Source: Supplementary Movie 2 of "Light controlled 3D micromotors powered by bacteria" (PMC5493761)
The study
The authors build microscopic 3D structures from SU-8 photoresist on a coverglass by two-photon polymerization, place them in a suspension of swimming E. coli, and test whether the bacteria can act as propellers for a rotor.

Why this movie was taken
It is a zoomed view of one structure, part of the basic description of the device. Each structure has a rotor (external radius 7.6 µm) with 15 tilted microchambers in its outer rim, each designed to fit one cell body, and four radial spokes joining the rim to a central ring around a vertical axis. A surrounding radial ramp carries a series of barriers. The bacteria are a smooth-swimming (non-tumbling) strain, HCB437, expressing the red fluorescent protein mRFP1, which makes the cell bodies visible. The first part is bright field (structure visible); the second is epifluorescence, shown in grey (bright = bacterial cell bodies). Single panel, 60x objective. No clock or scale bar is visible in the frames supplied; the movie's frame rate is not stated.

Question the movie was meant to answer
What, if anything, does the rotor do in the bacterial suspension, and where are the bacteria relative to its microchambers?

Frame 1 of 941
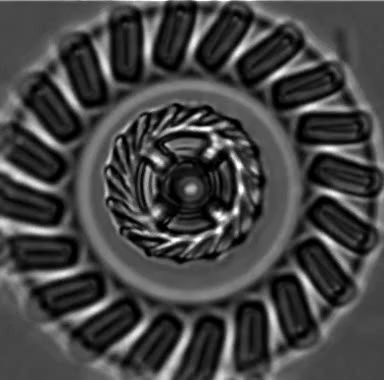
The propulsion here would come from E. coli, whose flagellar motors, driven by the proton motive force, spin helical filaments that bundle behind the body and push it forward. HCB437 does not tumble, so its cells should keep pushing where a wild-type cell would reorient and back out. In other work, swimmers of this kind accumulate at and follow solid walls. The ramp and its barriers are therefore probably there to steer cells toward the rotor, where a body could lodge in a chamber with its flagella still beating in the fluid outside. Inertia is negligible at this scale, so any rotation would reflect the balance between the trapped cells' summed torque and viscous drag, and should stop when thrust stops.

The chambers around the rim all lean the same way, so inward thrust from their outer mouths would add up to a counterclockwise torque in this view. The experiment asks whether the cells fill the chambers and deliver that torque.

For now, the rotor sits about 1 µm to one side of its axis, with its rim intact and a clear fluid gap separating it from the ramp. Refraction by the resist dominates the bright-field contrast, so I cannot tell which chambers hold cells, and a single frame cannot show whether the rotor is already turning.

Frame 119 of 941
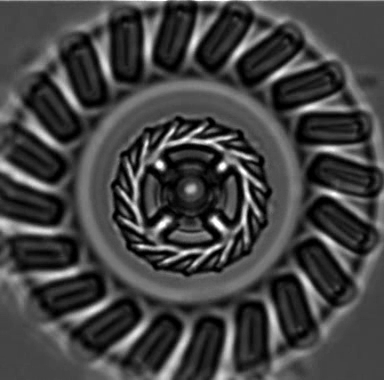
The rotor is turning counterclockwise while the ramp stays fixed, so something is supplying it with sustained torque, in the sense its tilted chambers predict. Its four spokes advance about 267° in fairly even steps, a little over 2° per frame, with no pause or reversal. Thermal jostling would give irregular, reversing turns, and coasting is impossible at this scale. Many trapped cells pushing together would probably produce this smoothness by averaging out the thrust of individual flagellar bundles. Faint blurred bodies that come and go outside the ramp fit a swimming reservoir, but chamber occupancy is still unseen.

The rotor's sideways displacement, roughly 1 µm, also swings counterclockwise around the axle, but through only about 110°, less than half the angle the rotor turns. Its rim goes from unevenly to more uniformly sharp, probably because it levels or changes height. Together these indicate a loose bearing. Uneven cell thrust or fluid forces could push the rotor sideways, but a push fixed to one part of the rotor should not lag behind it this way.

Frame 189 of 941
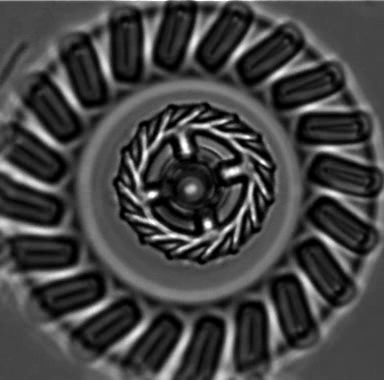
The rotor is still driven counterclockwise, the sense its tilted chambers should produce if cells push inward from their outer mouths. Over these 70 frames its spokes advance about 150° in fairly even steps, roughly 2° per frame, so the balance of torque and drag has hardly changed.

The rotor's sideways offset now keeps pace with it: the rotor starts displaced to one side and ends more than 1 µm away, nearly opposite, while the same two spokes keep looking longest. Over this stretch that points to a force imbalance carried by the rotor rather than a fixed outside push, although the offset lagged well behind the rotor earlier, so the link is not rigid. Empty chambers or unequal thrust among trapped cells would probably do this, since full, equal filling would cancel sideways forces. A built-in asymmetry, or a loose ring wandering around its axle, is an alternative.

A long, dark rod-shaped body outside the ramp is probably a bacterium, but chamber occupancy remains unresolved in bright field.

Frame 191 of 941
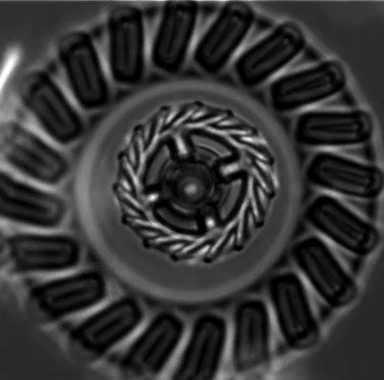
The rotor's microchambers appear to hold bacteria, the first sign here of where its torque comes from. The overlapping switch to epifluorescence adds mRFP1 signal to the fading bright-field image. New elongated signals lie between the tilted rim walls in many chambers around the rim, as expected of cell bodies lodged along the chambers. The mixed contrast does not yet allow a count, and the unlabelled flagella cannot show which way each cell pushes.

The spokes advance about 4° counterclockwise over these two frames, matching the earlier rate. Signal all around the rim makes a large run of empty chambers a less likely cause of the circling offset, though unequal thrust between cells remains possible.

A strongly fluorescent rod now lies almost where the dark rod was outside the ramp, supporting its identification as a bacterium. Diffuse signal over several barriers probably comes from out-of-focus cells on or above the ramp, the supply that could fill vacant chambers.

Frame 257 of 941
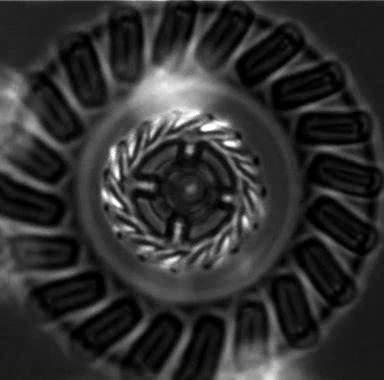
The E. coli are still driving the rotor counterclockwise, and their bodies now stand out in its chambers. Elongated mRFP1 signals outshine the dimming bright-field image around most of the rim, aligned with the tilted walls. My occupancy claim at frame 191 probably leaned partly on wall refraction; the evidence is stronger here, though an exact count is still not possible.

The longer pair of spokes advances about 150° over these 66 frames, a little over 2° per frame, so the trapped cells' net thrust has stayed nearly constant. The off-axis displacement swings round by somewhat less, about 130°, so most but not all of its motion follows the rotor.

Free cells pass the rotor in both directions. A broad mRFP1 glow, probably one or more out-of-focus cells, shifts continuously clockwise along the ramp's inner edge, against the flow a turning rotor should make, so it is probably swimming along a surface. Late in the interval another, fainter body comes in over the ramp and swings counterclockwise through the gap beside the rim at about 4° per frame, faster than the rotor turns. That one must also swim, with the rotor's flow perhaps helping. None can be seen entering a chamber.

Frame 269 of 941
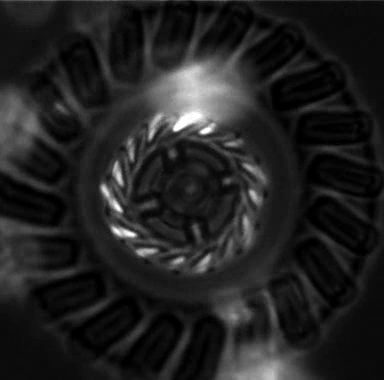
The lodged E. coli turn with the rotor, as cells held in its chambers should. The brightest mRFP1-labelled body and its neighbour stay between the same walls as the spokes advance about 25° counterclockwise over these 12 frames. At about 2° per frame, the rate is unchanged, so net thrust is steady and no cell visibly leaves or enters a chamber.

As the bright-field image fades, narrow bodies separate from the walls around the whole rim, and most, perhaps all, of the 15 chambers now look occupied. This makes wall refraction a weaker alternative. Their brightness varies, probably from differences in mRFP1 content or depth, so it is not a measure of thrust.

Free cells come and go along the ramp. A small mRFP1 body moves a few micrometres inward over a barrier, toward the rotor, probably by swimming. The body that had been swinging counterclockwise through the gap continues past the rim and heads back out over the ramp, as a visitor finding no vacancy would. The broad glow keeps shifting clockwise, against the rotor's turning, so the rotor's flow is unlikely to be carrying it.

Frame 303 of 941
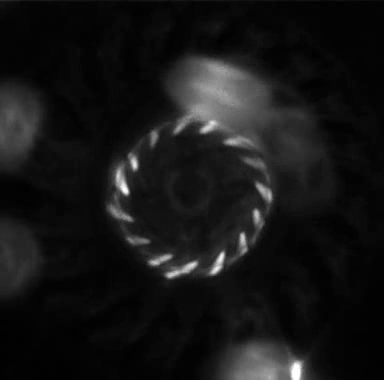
All 15 microchambers now appear filled with E. coli, and these cells keep the rotor turning counterclockwise. With the bright-field image almost gone, 15 elongated mRFP1-labelled bodies can be counted at roughly even spacing around the rim, settling the count left open at frame 269 and making wall refraction an unlikely explanation. Most look like single cells, but one looks bent or split into two segments end to end, so that chamber may hold a long cell or two. Each body slants so that its inner end leads the rotation. This fits cells lodged head-in with flagella beating outside, although the unlabelled flagella leave that inferred.

The brightest body and its neighbour travel about 75° in 34 frames, still roughly 2° per frame, with no exchange between chambers. Steady thrust from every chamber probably explains the smoothness. Full filling also argues against empty chambers as the cause of the circling offset, leaving unequal thrust, rotor construction or the loose bearing.

Free cells still lie over the ramp as blurred glows, and a sharp rod appears near its outer edge. With no vacant chamber, newcomers probably have little opportunity to add torque.

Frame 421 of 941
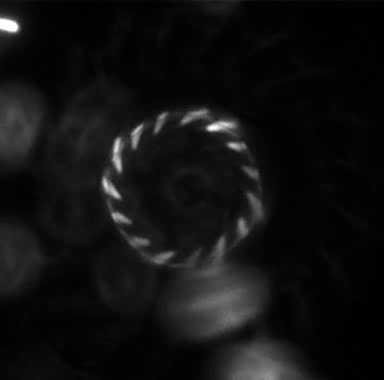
The lodged E. coli keep driving the rotor counterclockwise, while free cells pass beside it in both directions. The tangentially stretched mRFP1 glow, probably one or more out-of-focus cells hugging the ramp's inner edge, sweeps about 150° clockwise at a steady 1.3° per frame, and fainter glows ahead also progress clockwise. That continuity favours persistent wall-following over different cells appearing in turn. Meanwhile another cell comes in over the ramp, blurs, and from about frame 375 travels counterclockwise through the same gap, some 100° at about 2.4° per frame, close to the rotor's own rate. Opposite courses at nearly the same radius mean that swimming, not one swirl of fluid, sets the direction, although flow dragged by the rotor could speed one and slow the other.

All 15 chambers remain occupied. The brightness pattern of the bodies advances about 250°, still roughly 2° per frame, so thrust shows no sign of fading. The rotor's offset swings by a similar angle, so over this stretch the imbalance travels with it.

Bright cells cross the outer ramp without visibly displacing a lodged one. Several other glows stay fixed throughout, so those cells are probably stuck or stalled rather than an active reservoir.

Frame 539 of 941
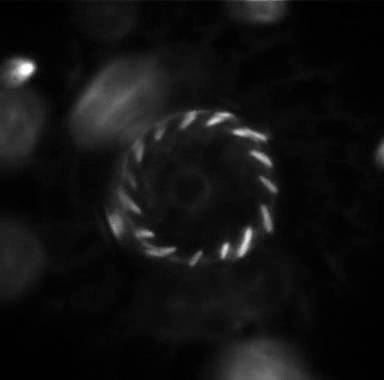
The full set of E. coli keeps driving the rotor counterclockwise with no sign of fatigue: over these 118 frames the brightest mRFP1-labelled cell travels about 250°, a little over 2° per frame, with its shorter, bright neighbour still trailing it. All 15 chambers remain occupied. The rotor's displacement from its axis swings only about 190°, roughly 60° less than the rotor, so the sideways imbalance does not simply ride on it.

The ramp delivers visitors that find no vacancy. The cell that had been going counterclockwise beside the rim leaves outward over the ramp around frame 445. From about frame 525 a bright, wobbling cell swims in, reaches the outside of the rim near frame 535 and slides along it in the direction of rotation, blurring as it goes. No resident is displaced.

The glow hugging the ramp's inner edge continues clockwise for another 150° or so, still about 1.3° per frame. Farther out, one blurred glow progresses counterclockwise while another goes the opposite way. Rotor-driven flow alone would not readily produce both, so active swimming probably dominates out there, and the opposite courses beside the rim say the same.

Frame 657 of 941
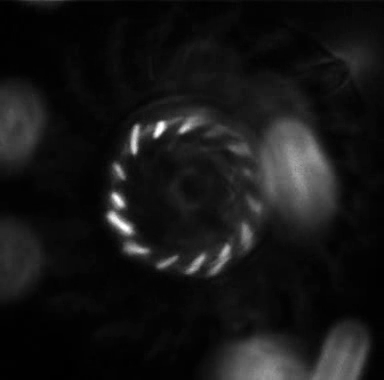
The E. coli lodged in the rotor still drive it counterclockwise at a little over 2° per frame: the brightest mRFP1-labelled cell advances about 250°, its shorter neighbour trailing, and all 15 chambers stay filled. The visitor beside the rim moves on counterclockwise and fades from focus without displacing a resident, as expected when there is no vacancy.

The cells roughly opposite the brightest one stay dim and blurred as they go round. The rotor is probably tilted, with the tilt turning with it, while the sideways offset follows a little more slowly. Lower mRFP1 content could contribute to the dimness.

The free cell or cells hugging the ramp's inner edge continue clockwise but slow to about 1.0° per frame while the rotor's rate holds. Farther out, a blurred elongated cell also moves clockwise, covering a comparable distance per frame at nearly twice the radius. Flow from the rotor should weaken outward, so this favours swimming along the structure as the main cause, without excluding some flow near the rim.

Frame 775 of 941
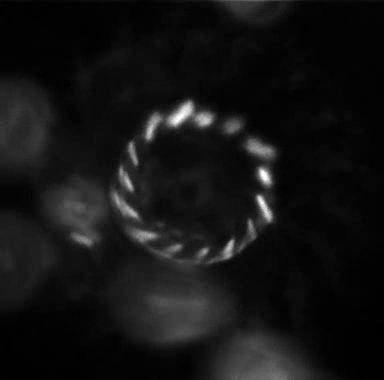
The trapped E. coli go on propelling the rotor counterclockwise at about 2° per frame: the brightest mRFP1-labelled cell advances about 250°, its shorter neighbour still trailing, and all 15 chambers stay filled.

Which residents look sharp has changed. Within about six frames near frame 738 the brightest cell and those behind it become broad and blurred, while the formerly dim cells opposite become clearer. The stationary glows spread at the same moment, so the focal plane was probably shifted. This supports a tilted rotor carrying its residents at different heights, and makes low mRFP1 content a weaker explanation for the dim side.

The glow hugging the ramp slows further, from 1.0° to about 0.9° per frame clockwise, without a matching change in the rotor, while a blurred cell farther out passes counterclockwise. Swimming explains this better than rotor-driven flow. One cell beside the rim, travelling clockwise ahead of the glow, comes into focus near frame 755 as a sharp body and moves outward onto the ramp, while another blurred cell comes in toward the rim. No resident is displaced.

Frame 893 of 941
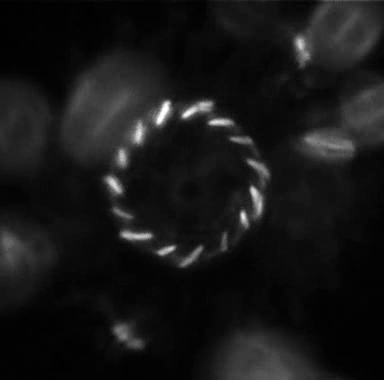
The lodged E. coli, still filling all 15 chambers, drive the rotor through another 245° or so counterclockwise, about 2.1° per frame, a few percent slower than before.

How the rotor sits in its bearing does seem to change. Residents that look blurred on the high or low side at first sharpen as they pass one side of the ramp, while those behind them blur there in turn. By the end nearly all 15 mRFP1-labelled bodies are crisp. The stationary glows hardly change, so the rotor has probably levelled. The tilt no longer turns with the rotor, and the sideways offset advances only about 110°, so neither is rigidly carried by it.

The free cell that came in from the ramp blurs and sweeps counterclockwise through the gap, about 145° at 2.2° per frame, the rotor's own rate. It passes the clockwise wall-hugging glow and leaves over the ramp near frame 845. Swirl from the rotor may help to carry it. The glow meanwhile goes on clockwise at about 1.1° per frame, so swimming must set its direction. Late on, one sharp free cell moves steadily inward along the ramp, from about 23 to 15 µm from the axis, and others also approach, though none reaches the rotor yet.

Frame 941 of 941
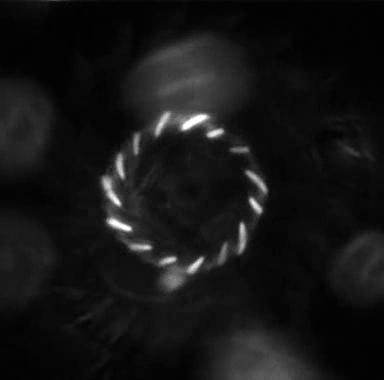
The lodged E. coli still drive the rotor counterclockwise, by about 96° over these 48 frames or 2.0° per frame. All 15 chambers are filled at the movie's end. The rate is about a tenth below its early value, which could reflect slightly weaker thrust, more drag as the rotor settles, or visitors brushing the rim.

The ramp again delivers swimmers to the rotor, but full chambers take none in. One mRFP1-labelled rod swims in, grazes the rim in the direction of rotation and leaves on a nearly straight course, as expected of a cell that does not tumble. A second reaches the rim and probably passes above or below the rotor, since scattered light moves from rim to axis to the far side. A third ends against the outer rim. No resident is displaced.

The chamber whose body looked split keeps its two segments end to end, turning together. They have been there since the bodies first became visible, so nothing has divided or wedged in during the movie; a long cell, two cells lodged earlier, or distortion by the chamber walls could explain it.

The wall-hugging glow and another farther out both continue clockwise, near 1° per frame, again favouring swimming over rotor-driven flow.

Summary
Non-tumbling E. coli lodged in the rotor's tilted chambers propel it. Flagella, unseen here, probably beat outside the rim and push each body inward. The shared tilt turns that thrust into counterclockwise torque, balanced by viscous drag.

The rotor turns counterclockwise from the first frames. As fluorescence replaced bright field from frame 191, mRFP1-labelled bodies emerged in the chambers, and by frame 303 all 15 appeared filled. They stayed filled to frame 941, turning with the rotor at about 2.2° per frame, or about 5.6 turns over the whole movie. The rate eased by roughly a tenth toward the end. No resident was visibly lost or replaced. Filling preceded the fluorescence, so this movie does not show how cells entered.

Free cells swam on the ramp throughout. Several reached the gap or the rim (around frames 250, 400, 535, 800 and 900–941), travelled beside it in the direction of rotation and mostly left; none joined. The rotor's sideways offset and tilt changed as it turned.

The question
The rotor turns continuously counterclockwise at a nearly constant rate, with bacteria in all 15 chambers. The movie answers both parts clearly. Frames 1–189 establish the rotation, and frames 257–303 show the filling. Frames 303, 657 and 941 show occupancy persisting while the same bright cells travel around the axis.

That the bacteria cause the rotation is strongly supported rather than proven: direction matches chamber tilt, and all 16 rotors in the paper's companion array movie turn the same way, but flagella are unlabelled and there is no empty-rotor or non-motile control. How they push is inferred. In other work, E. coli confined under symmetric discs turned them through the torque of their rotary flagella, whichever way the cells pointed (PMC13086583), so rotation alone does not prove head-in thrust. With filling constant, the movie cannot relate speed to cell number.

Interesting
1. Free cells pass the rim both ways. A broad glow, one or more cells hugging the ramp's inner edge, circles clockwise at 1.3 to 0.9, then 1.1° per frame; visitors go counterclockwise at about 2 to 4° per frame, some matching the rotor. Swimming must set the direction, and the rotor's swirl may speed one and slow the other. I am moderately sure. Passive beads and a mirror-image rotor would separate the two.

2. The rotor's sideways offset circles counterclockwise but slips: about 4.2 turns for the rotor's 5.6, sometimes keeping pace and sometimes lagging. Its tilt turned with it until about frame 735, then stopped following and lessened. Unequal thrust fixed to the rotor cannot fully explain this, so a loose ring wandering on its axle is likely involved. I am confident of the slip but unsure of its cause. Labelling flagella, or using light-controlled proton pumps to equalise cells' power, could test the residents' part.

3. One chamber holds a body in two segments end to end, from its first clear view near frame 285 to the end. It may be a long cell, two cells lodged before fluorescence, or distortion by the chamber walls. My confidence is low; membrane staining could distinguish these.

